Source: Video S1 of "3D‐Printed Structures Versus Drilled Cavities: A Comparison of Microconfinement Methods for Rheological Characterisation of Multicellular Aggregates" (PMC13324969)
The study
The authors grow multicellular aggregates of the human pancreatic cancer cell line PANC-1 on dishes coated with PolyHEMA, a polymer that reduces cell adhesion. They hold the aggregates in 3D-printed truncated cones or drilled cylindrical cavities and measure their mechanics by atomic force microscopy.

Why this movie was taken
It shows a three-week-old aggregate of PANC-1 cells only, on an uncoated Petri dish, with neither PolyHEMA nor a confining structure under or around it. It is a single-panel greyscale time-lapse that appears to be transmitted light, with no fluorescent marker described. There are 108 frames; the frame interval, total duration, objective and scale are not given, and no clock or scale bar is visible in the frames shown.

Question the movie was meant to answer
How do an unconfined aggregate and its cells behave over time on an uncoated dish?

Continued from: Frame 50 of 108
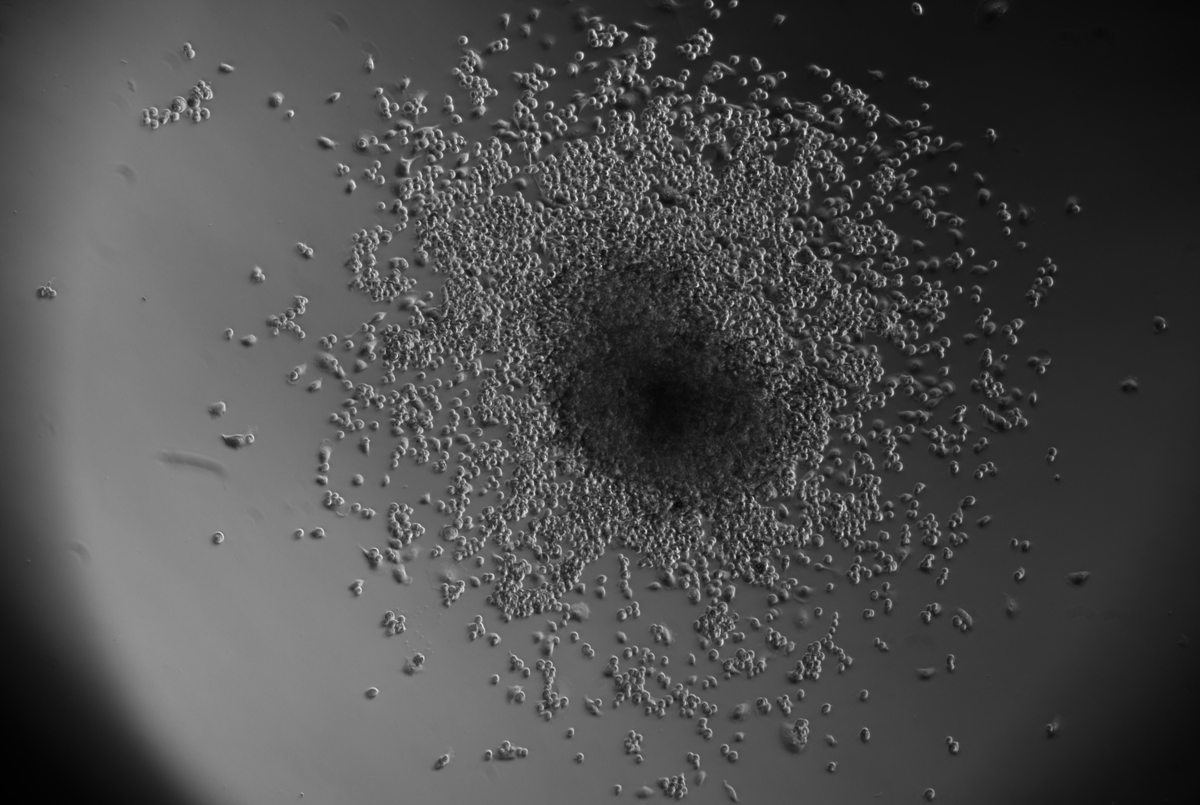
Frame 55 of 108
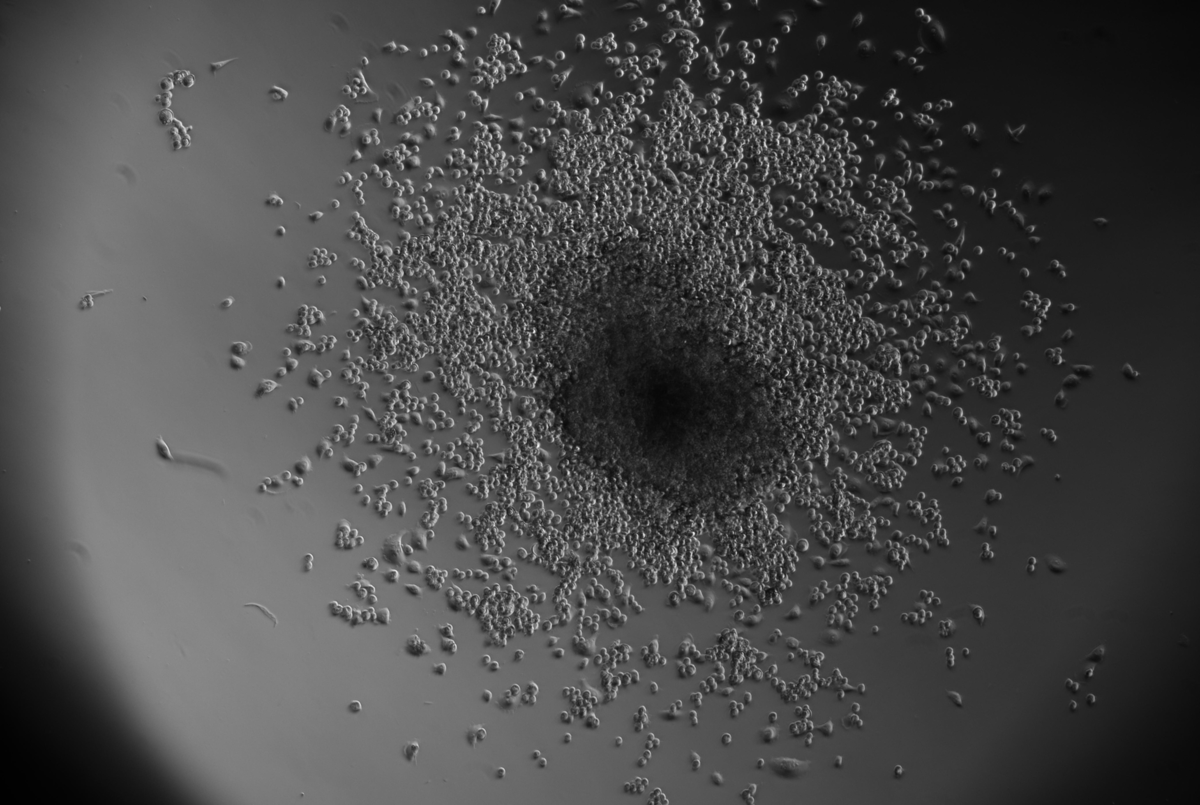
The core's right flank changes again: its compact bulge flattens as cells move out into a broad packed shoulder, so the tightening I described was temporary. The densest centre stays put and does not lighten, so the flank loosens without visible loss from the deepest layers.

The clearest new evidence for crawling comes from outlying cells on the left. A tiny group at the far edge puts out a long, thin process, which swings round until it points toward the aggregate, and the group advances that way by about four rounded-cell widths. Meanwhile a spindle cell beside the far-left cluster stretches and pivots while hardly travelling. Uniform fluid flow would not easily carry one group and leave another exposed cell behind, so the moving group is probably pulling itself along through integrin adhesions and actomyosin, while the spindle is held at its ends. The inward mover alone does not show attraction. At the lower-left rim, a few cells are broad and flattened.

The far-left cluster swings upright and bends into an arc without breaking up, so its contacts evidently slide or turn over while still holding. Most cells in the halo remain rounded.

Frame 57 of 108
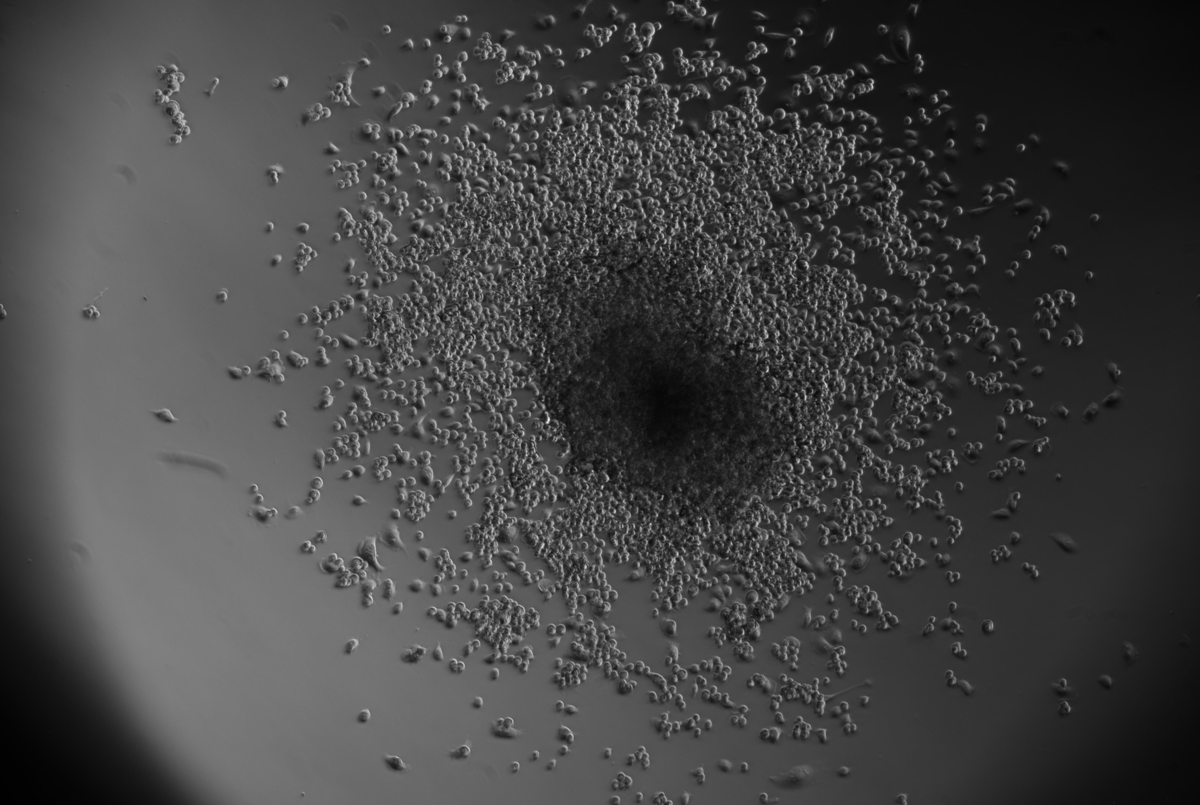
The aggregate changes little in extent over this short interval, but cells keep rearranging within it. The densest centre stays put. Cells further occupy the sparse upper-right part of the packed zone, while the cover beside the core's lower-left edge thins, exposing dish next to the mound. Dispersal is therefore uneven around the core, probably combining outward flow with sideways movement and local clumping.

The far-left cluster straightens from an arc into a thicker upright string without travelling far, so cells can change neighbours while the group stays connected. The tiny group at the far edge keeps a thin process but makes no clear further inward progress, which weakens my earlier suggestion of directed crawling.

In the lower-left halo, a cell becomes angular and broad-based, and a long process extends from a clump at the lower-right margin. Both probably reflect local anchorage and actin-driven extension, although most cells remain round.

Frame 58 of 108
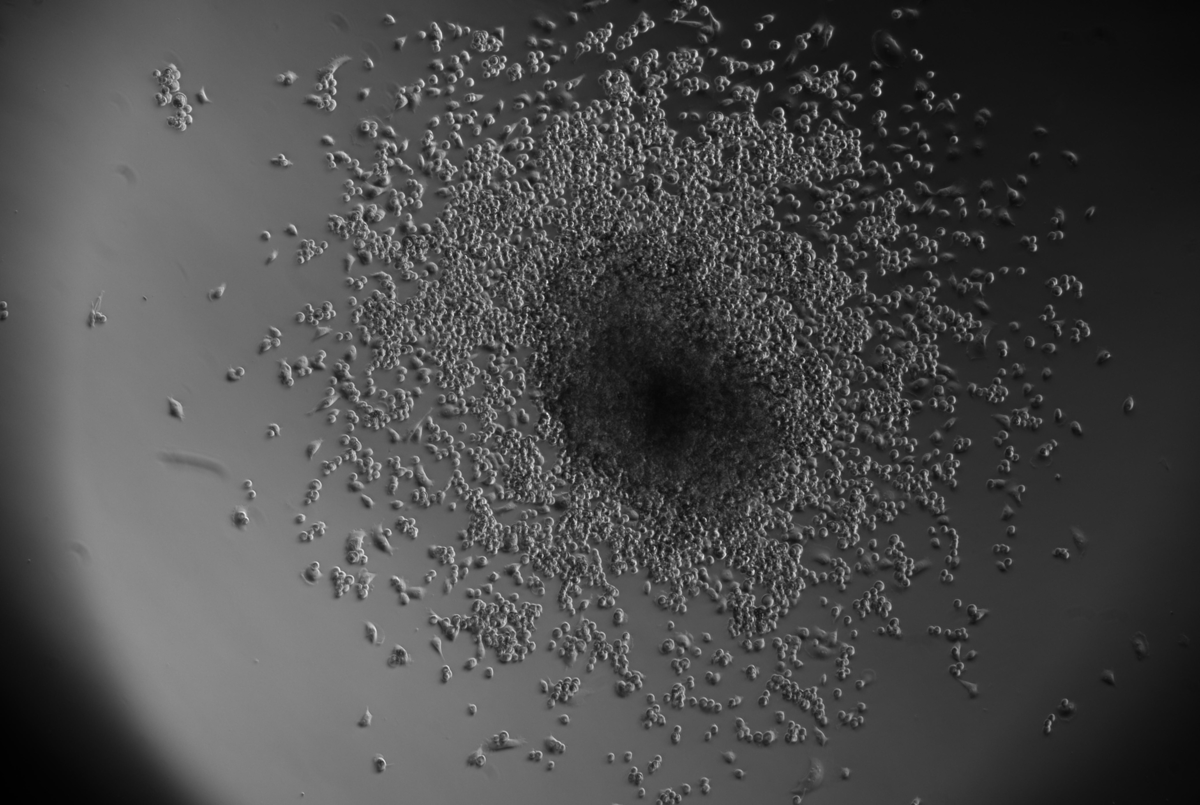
Cells in the left halo are switching between rounded and spread shapes, though only some can be matched across this single step. A solitary cell below the rim becomes pointed with a thin skirt, as expected if it takes hold of the dish and extends actin-driven protrusions. Farther up the left margin, a broad, spread cell appears to draw in around its body as it shifts, though its match is less certain. These cases support my earlier suggestion that anchorage is often transient.

Other attachments last longer. The two broad cells within the lower-left halo stay spread close to their previous positions. Toward the upper left, a large cell at the edge of a small clump keeps a wide, fan-shaped sheet on the dish, so lamellipodial spreading is already well developed in a few cells.

The far-left string shortens into a clump while the spindle beside it draws in and tilts. The long process at the lower-right margin is no longer evident. The core barely changes, and rounded cells still dominate.

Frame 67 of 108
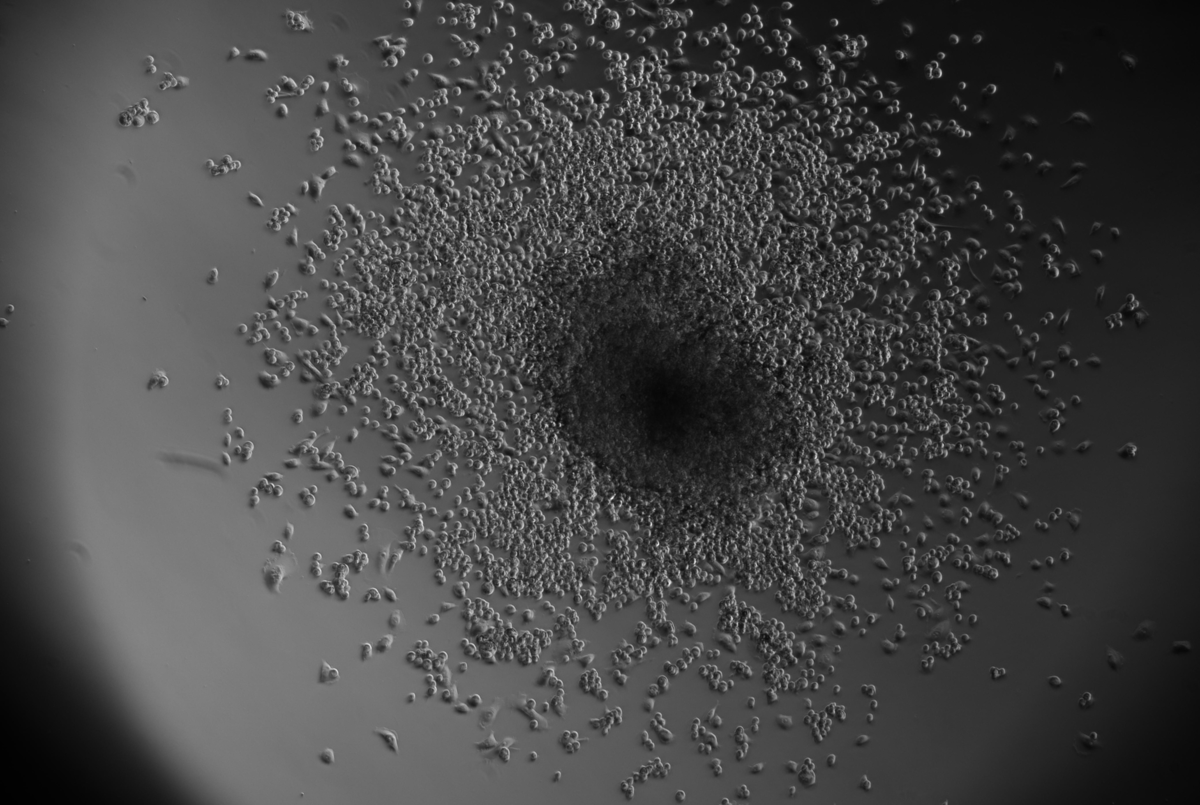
The aggregate keeps dispersing at a slow, steady pace. Cells fill the gaps in the upper-right packed zone, and the halo moves outward, most clearly on the left, in small steps with no sudden release. Cover beside the core's lower-left edge, which I described as thinning, becomes denser again, so that loss was temporary. The dark centre stays in place and the core neither shrinks nor lightens visibly, so hidden layers or unseen division may be supplying cells.

The far-left cluster lengthens, bunches up, then splits: a small group leaves its lower end and moves toward the aggregate while the remainder shifts away. That remainder then loosens and divides in turn, its upper cells parting from the lower ones. The opposing movement resembles motile parts pulling until the bonds between them, probably cadherin-based, give way. It also argues against uniform flow and against a shared attraction to the aggregate, though the pieces may yet rejoin.

In the upper-left halo, a broad fan-shaped cell beside a small clump trails fine threads on the dish for several frames, probably retraction fibres left where adhesions held as its edge withdrew. Broad or branched cells in the lower-left halo and a long, fine process at the upper right also show local anchorage, but most cells remain round.

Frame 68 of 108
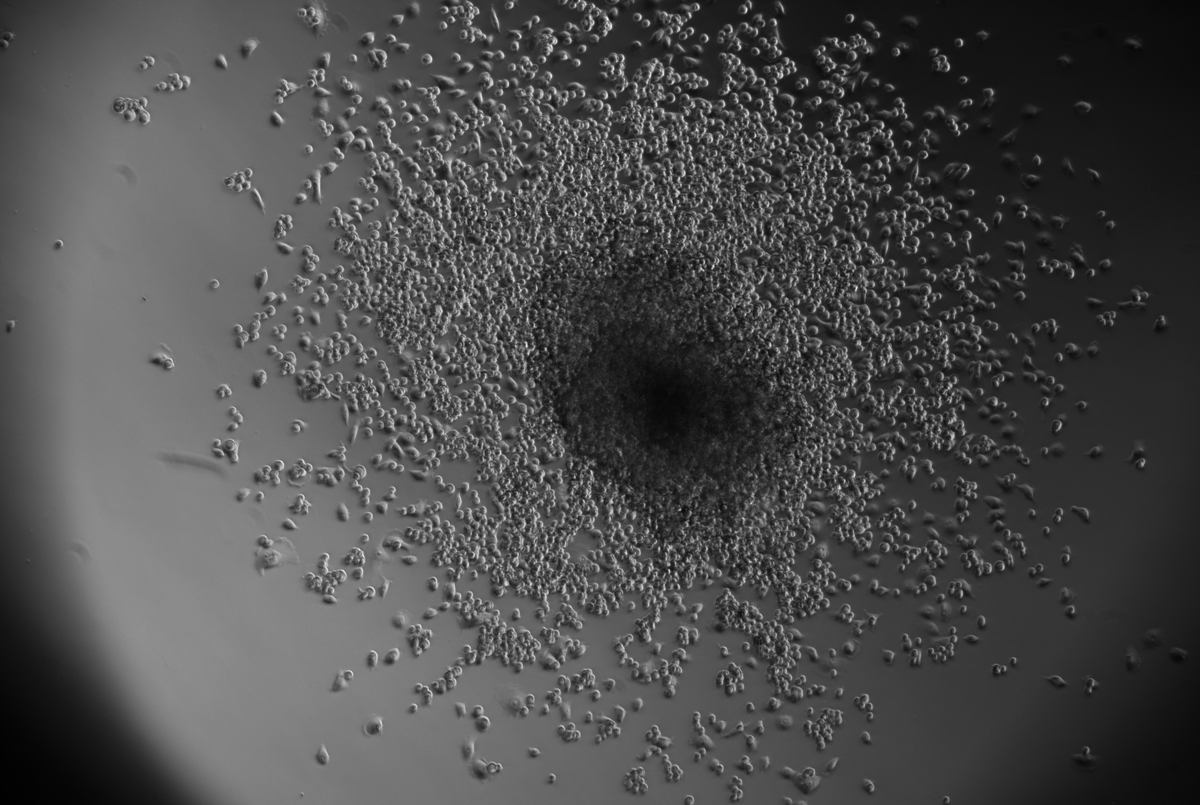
A few PANC-1 cells in the left halo are extending thin, fan-shaped sheets over the dish, caught here at work over a single step. The broad cell at the lower-left edge moves by about one rounded-cell width while its fan on the side facing the aggregate becomes wider and better defined, as expected of an actin-driven lamellipodium choosing a direction. Farther out, a tiny isolated group shifts along the rim with a fan on its leading side, which fits protrusion and new integrin adhesions pulling it forward. Below, a pointed cell probably becomes a round body ringed by a thin skirt, though that match is less certain. Because these sheets are so faint, I may have counted too many round-bodied cells as unattached.

The small group that split from the far-left cluster continues inward and meets an elongated cell near the rim, while the remainder hardly moves, so the pieces have not rejoined. The core and overall spread change little over this step.

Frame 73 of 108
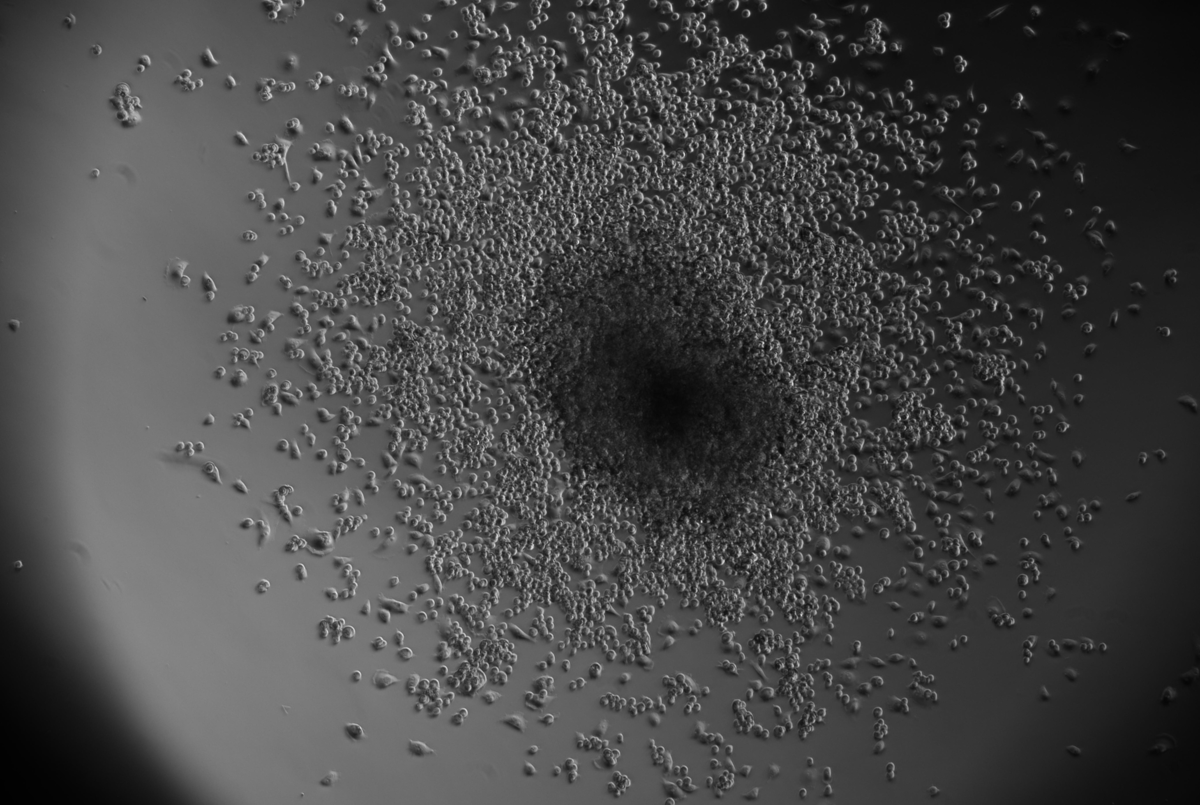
Outlying cells keep crawling and exchanging partners while the core barely changes. The tiny fan-bearing group on the left rim advances steadily along the margin, roughly tangential to the aggregate, meets another spread cell, and by the end stands apart from it with a thin sheet spread in front. A step-by-step advance with a protrusion is better explained by actin-driven lamellipodia and new integrin adhesions than by drift, and its sideways path argues against simple outward pushing.

The broad lower-left cell is crawling too. It moves in the direction of its fan, first along and into the rim, lengthens as it squeezes past small clumps, then turns and by the end carries a crescent-shaped sheet on its other side. Reversing the protrusion before reversing its path is what a self-propelled cell would do, and contact with the clumps may have prompted the turn.

The small group released by the far-left cluster probably joins the halo, where an elongated, branched cell now touches a clump. The parent cluster tightens upright without travelling far. To the right of the core, cells gather into a rosette that persists for several frames, and a similar clump forms at the lower-left margin, so local cohesion continues within the dispersing sheet.

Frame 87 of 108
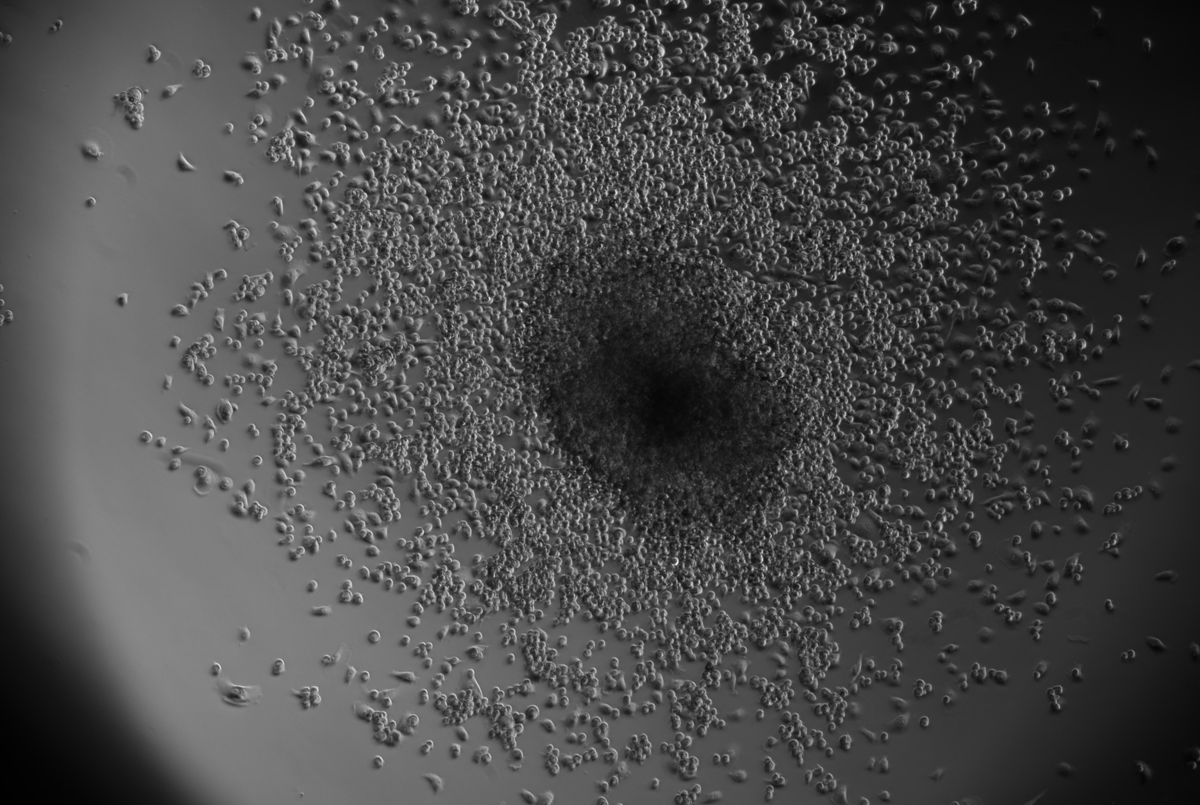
The aggregate keeps feeding a slowly widening halo, and single spread PANC-1 cells now give the clearest cases of sustained crawling. The broad cell at the lower-left rim leaves the halo and moves away over roughly 15 rounded-cell widths, at an angle to the aggregate's edge and with its thin sheet still spread. On the left, the fan-bearing cell that was running along the rim keeps going, one step per frame, until it nears the far-left cluster, then passes to its outer side and rounds up within a thin skirt. Lamellipodial actin and turnover of integrin adhesions best explain such travel, so spreading is not always brief. The two cells take different headings, which argues against a shared flow or a common outward signal. The far-left cluster itself hardly travels.

To the right of the core, the rosette is absorbed as cells fill the gaps around it. A second dense clump forms nearer the core's upper right and persists, while a narrow cleft opens between it and the core, with stretched cells lying in it. Local contraction could open it, but so could uneven outflow. The core neither shrinks nor lightens; reserves, or unseen division, must offset its losses.

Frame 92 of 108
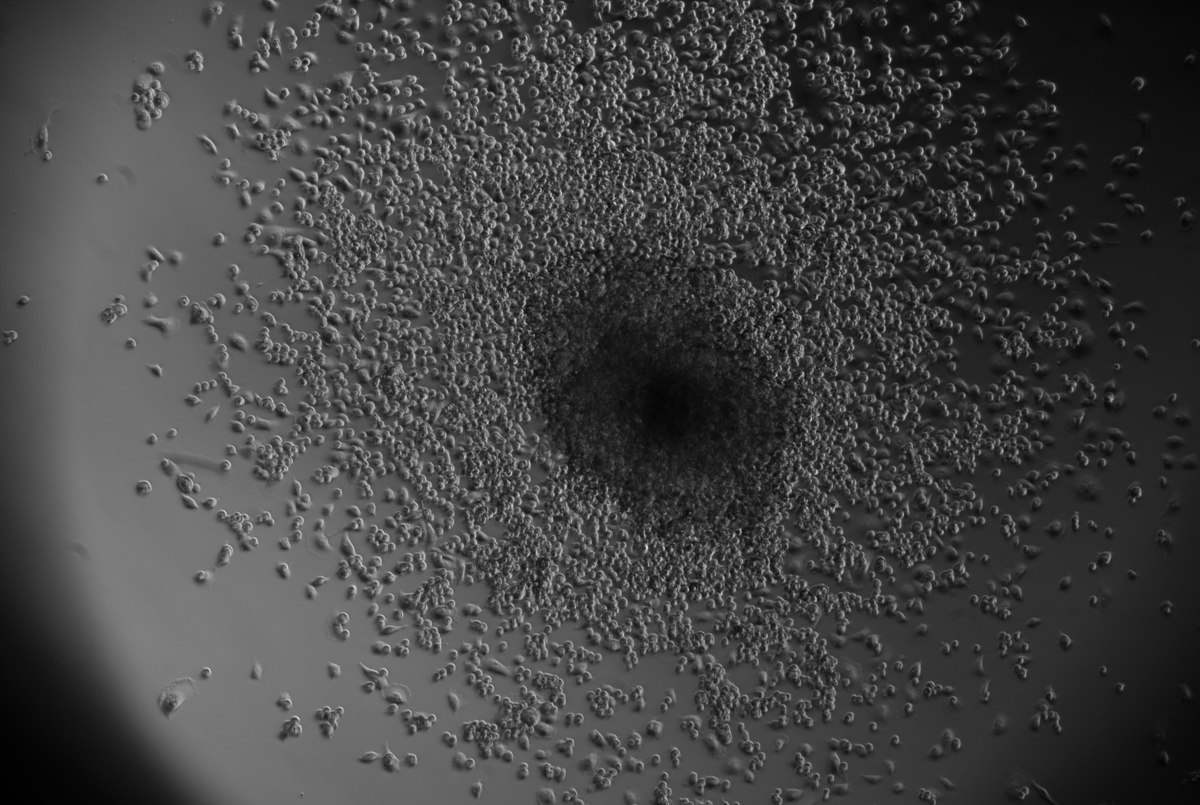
Outlying PANC-1 cells keep crawling while the tissue around the core rearranges with little net change. The broad cell beyond the lower-left rim continues outward for most of this interval, at a little over one rounded-cell width per frame, its body tapering as it goes. At the end it stops gaining distance and swings its wide sheet round to the side facing the rim. A new zone of actin protrusion is probably redirecting it, while integrin adhesions hold and actomyosin draws up the old rear.

Beyond the far-left cluster, the lone spread cell that came to rest there, if matched correctly, becomes thin and branched and also moves steadily outward. The cluster itself hardly travels, so sustained movement here belongs to spread single cells, probably because they are freer of neighbours pulling on them.

To the right of the core, the cleft shifts and narrows in places but bare dish still shows through it, and long, thin cells lie along it for part of the interval. Uneven cell flow could keep it open while neighbours refill it only in part; a lasting separation is not shown. Rounded cells still dominate, and the halo's extent changes little on the left.

